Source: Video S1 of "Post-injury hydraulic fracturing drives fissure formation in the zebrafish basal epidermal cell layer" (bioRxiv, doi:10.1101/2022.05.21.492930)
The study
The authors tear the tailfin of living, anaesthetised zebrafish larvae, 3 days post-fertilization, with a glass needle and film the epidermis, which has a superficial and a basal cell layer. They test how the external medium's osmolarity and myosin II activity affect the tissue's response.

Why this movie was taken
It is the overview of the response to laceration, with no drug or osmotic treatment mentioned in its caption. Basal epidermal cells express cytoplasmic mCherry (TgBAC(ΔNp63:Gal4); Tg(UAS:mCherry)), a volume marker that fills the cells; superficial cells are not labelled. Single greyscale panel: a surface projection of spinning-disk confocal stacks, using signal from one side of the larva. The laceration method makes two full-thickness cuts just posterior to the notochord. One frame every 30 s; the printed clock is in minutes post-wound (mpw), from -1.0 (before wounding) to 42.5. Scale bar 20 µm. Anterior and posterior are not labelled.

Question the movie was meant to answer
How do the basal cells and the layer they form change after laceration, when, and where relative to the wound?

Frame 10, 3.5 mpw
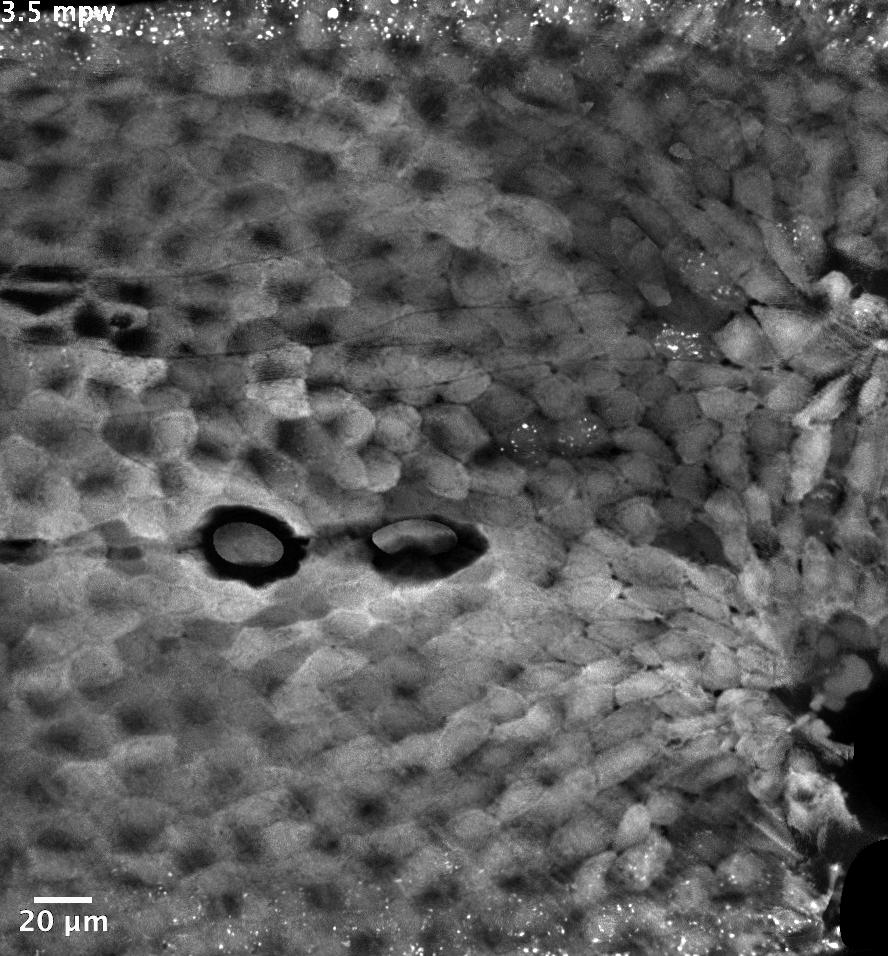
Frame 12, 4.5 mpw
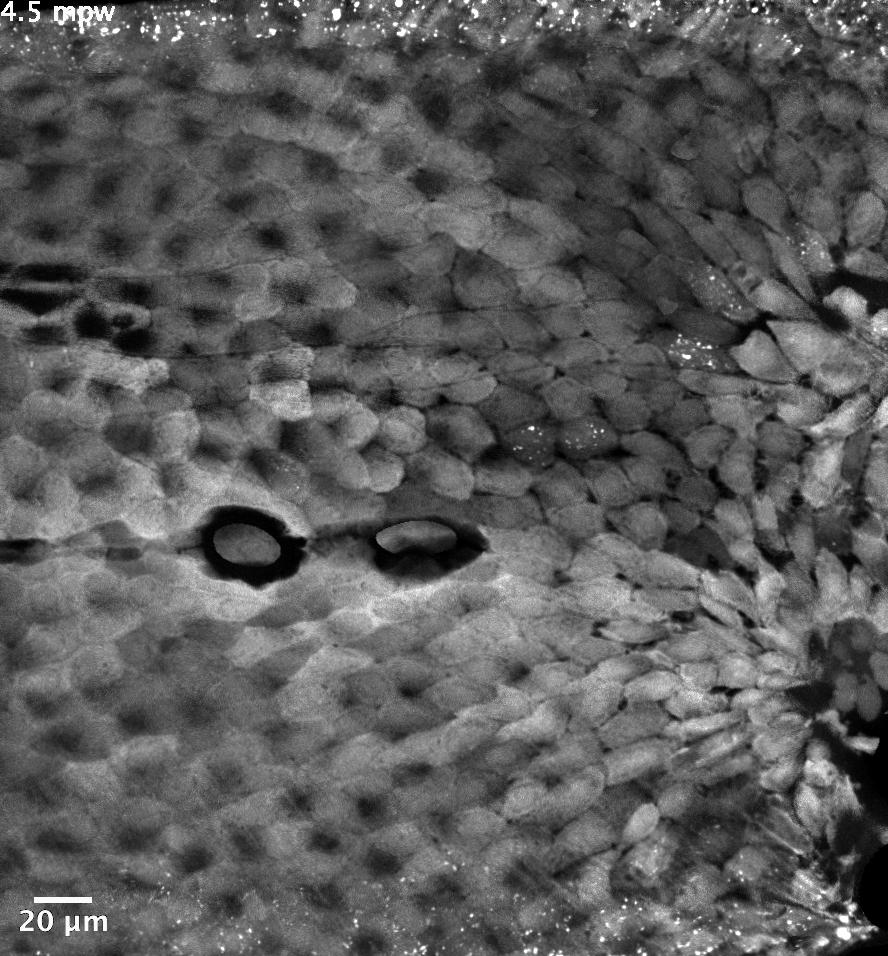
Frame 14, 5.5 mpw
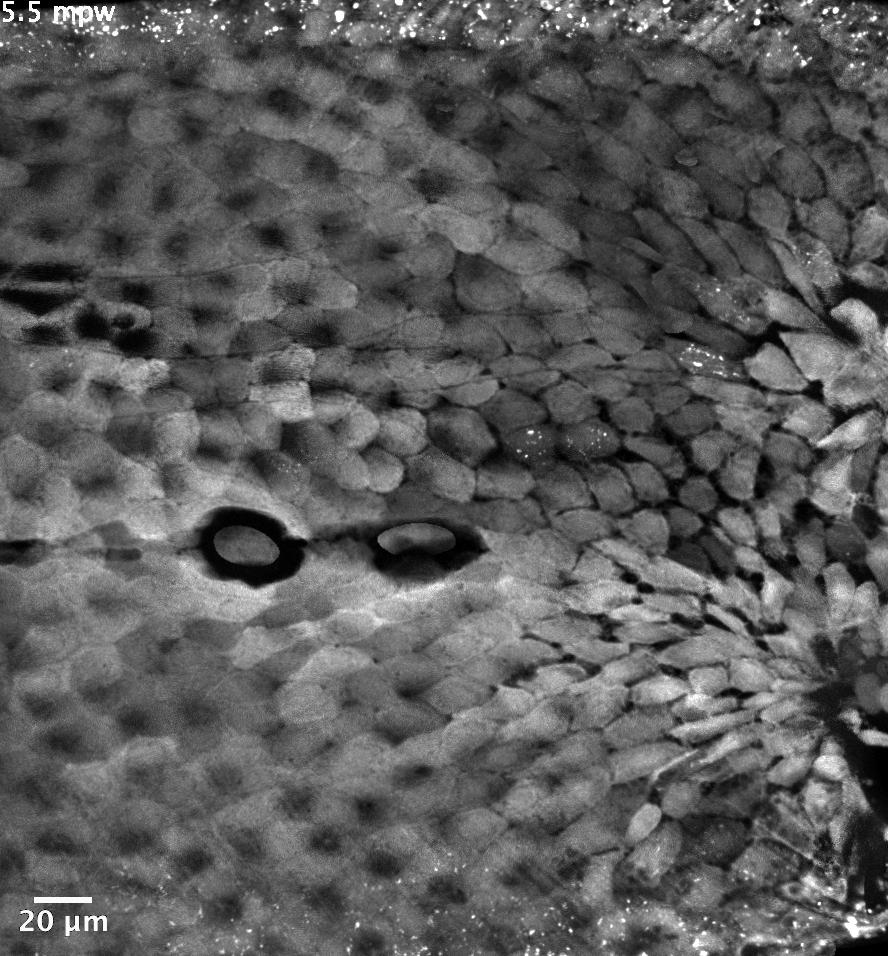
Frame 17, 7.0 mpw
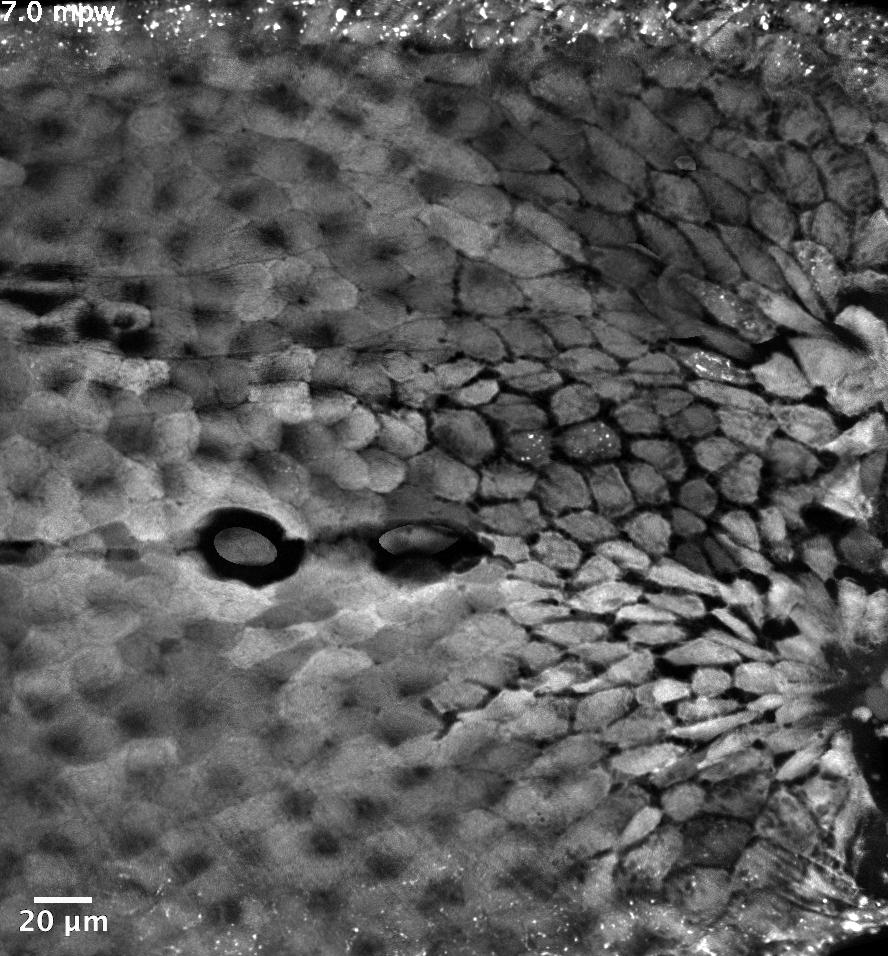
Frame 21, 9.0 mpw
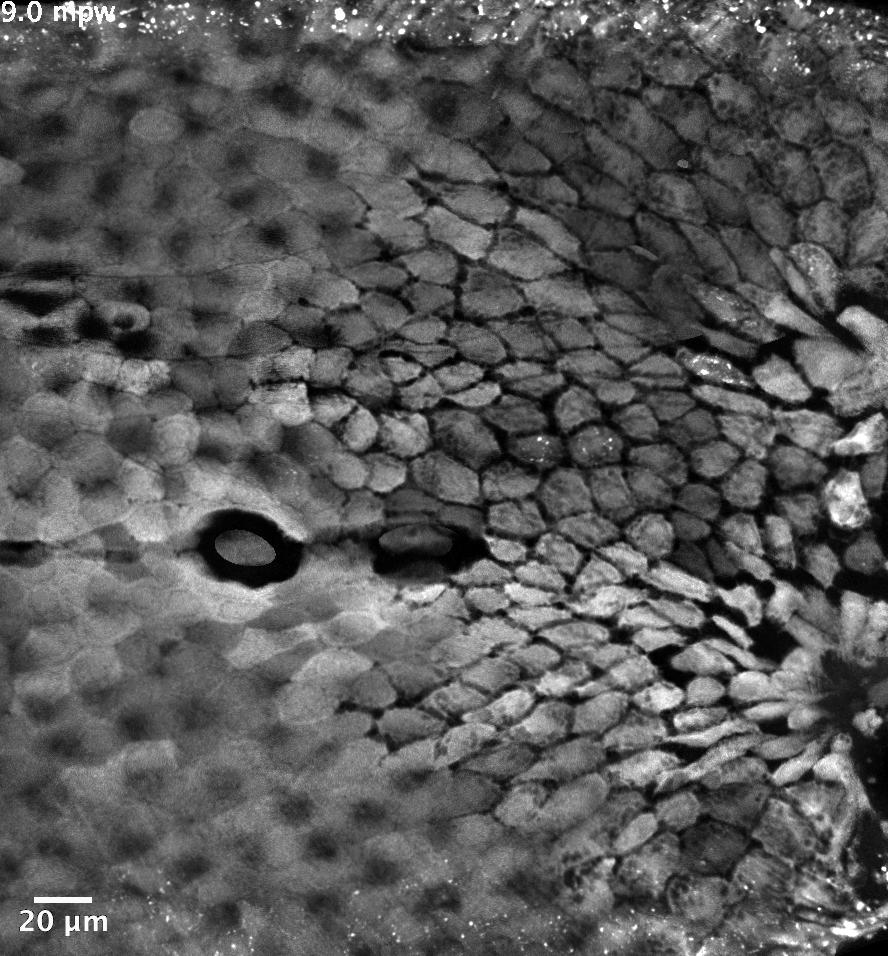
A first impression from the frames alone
A wave of cell-cell separation crosses nearly stationary basal cells well after the migration burst. Seen: small dark pits appear at cell edges and corners by about 3-3.5 mpw, some tens of µm from the margin. They widen into channels by 7 mpw, and the boundary of separated cells then moves forward past the first neuromast while the neuromasts and puncta-bearing cells hold still. Most cells keep their neighbours. Tissue flow therefore cannot carry the front. Inference: external fluid forced or drawn between cells may open the junctions from within, like a hydraulic fracture. A relayed signal that makes cell edges retract would look similar in a cytoplasmic volume marker. Known from the same study: dextran fills such spaces and isotonic medium largely prevents them.

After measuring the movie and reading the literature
Skin cells near a wound come apart forward
After a zebrafish larva's tail fin is torn, gaps open between the deeper skin cells near the cut and spread forward through cells that have nearly stopped moving, which the source paper already reports and explains as outside water being forced between the cells.

Tearing the tail fin makes basal skin cells run toward the cut and then come apart. The first reader's description is correct with one limit, and it is the central finding of the source paper.

The limit comes first. Near the wound the cells are still moving: of 33 tiles where seams arrive before 6.5 min, only 5 move slower than 1 um/min. Farther forward the claim holds: of 75 tiles reached later, 71 move slower than 1 um/min.

Dark pits appear at cell corners by 3-3.5 min and become channels by 7 min. Dark seams rise from 1-2% to about 25% of pixels, beside the wound first and at the anterior edge at about 24-30 min. In 76 of 96 neighbouring tile pairs the anterior tile opens later, with 11 ties and 9 reversals, most of these at the margin. The tissue moves the other way and has almost stopped by 7 min, so flow does not carry the front. The cell mosaic survives opening in 61 of 61 patches; single neighbour pairs were not tracked. Bleaching, saturation and repeated frames do not explain it.

The front repeats in both control panels of Videos S5 and S6, is absent in the one isotonic panel and stays within about 50 um of the wound in the one blebbistatin panel. Separation is also visible in S2, S4 and S7.

The best explanation is the authors': outside water enters, the wound seals and contracts, and pressurised fluid opens the contacts. The osmotic requirement (0 of 11 against 30 of 30 larvae), dye filling, EM gaps and retained tethers support it. Pressure is inferred. The dye movie does not show fluid arriving first: dye and gaps arrive within 0-2 frames, with dye if anything later. A relayed retraction signal is less likely, since the known calcium wave is far faster, but contraction within basal cells remains open, as the authors say.

The paper states that fissures form as cells slow, start at tricellular junctions and travel anteriorly, and gives 6 min, 21 um/min and 130 um. The legend of this movie says the same.

What is left is small. The front slows over its full course in 3 of 3 control fronts, but before 12 min only 2 of 3 slow and one is constant, as in the paper's own example. That agrees with the published fast-then-slow description. The finding is real and well interpreted, but already reported.

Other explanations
1) Relayed signal making basal cells retract their edges (about 10% as main driver). For: looks the same in a cytoplasmic marker; myosin II is needed for spread; dye did not arrive before opening; the authors do not exclude contraction within basal cells. Against: outside dye fills the gaps, isotonic medium removes them though it still allows a partial wound response, bodies do not brighten. The calcium wave in this wound model runs about 200 um/min, far faster than this front; a delayed relay is not excluded. 2) Passive tearing by stretch or migration (about 3%). For: seams near the wound open while cells still move, in 28 of 33 early tiles at 1 um/min or more. Against: 71 of 75 later tiles open below 1 um/min, and mosaics persist. 3) Imaging effect or local thinning without true gaps (about 2%). For: pre-wound seams vanish and later ones appear, so the index is not specific. Against: frame checks, maximum projections, EM and sections, dye. 4) Swelling matrix in the gaps: not ruled out by the paper; a contributor rather than a substitute.

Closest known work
Nearest: the source preprint 10.1101/2022.05.21.492930 (opened): same phenomenon, movie and explanation; nothing of substance is left as new. Its published version is cited as Kennard et al. 2023 Curr Biol in PMC10656516; not opened. PMC7721437 (opened, keyword passages): same wound model, calcium wave about 200 um/min and migration wave about 40 um/min; no fissure passage returned. PMC10656516 (opened, keyword passages): hydraulic microlumens in adhered lipid vesicles; no tissue or wound. Casares 2015 and Dumortier 2019, known only through the source Discussion: hydraulic cracking in stretched monolayers and the mouse blastocyst. PMC13072079 (opened, keyword passages): xylazine disrupts basal keratinocyte contacts; no hydraulic fissuring in the passages returned. PMC12916771 (abstract only): osmotic wound signal about 50 um/s, vessels.

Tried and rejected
(a) Dye ahead of gap opening in Video S4: faint lines ahead of the front match neither the gaps at that time (r=0.034) nor later gaps (r=-0.021; shifted null -0.009 +/- 0.035); origin unknown. (b) Cells compacting or brightening at the front: flat within about 1.5%. (c) Flattening of the layer before opening: coarse texture rises with the seams, not before; unresolved. (d) Duplicated frames, saturation, bleaching: none that explains the seams. (e) A square-root law from the main movie alone: rejected as general after the control panels. (f) Outward front in blebbistatin: 9 bins, no consistent direction.

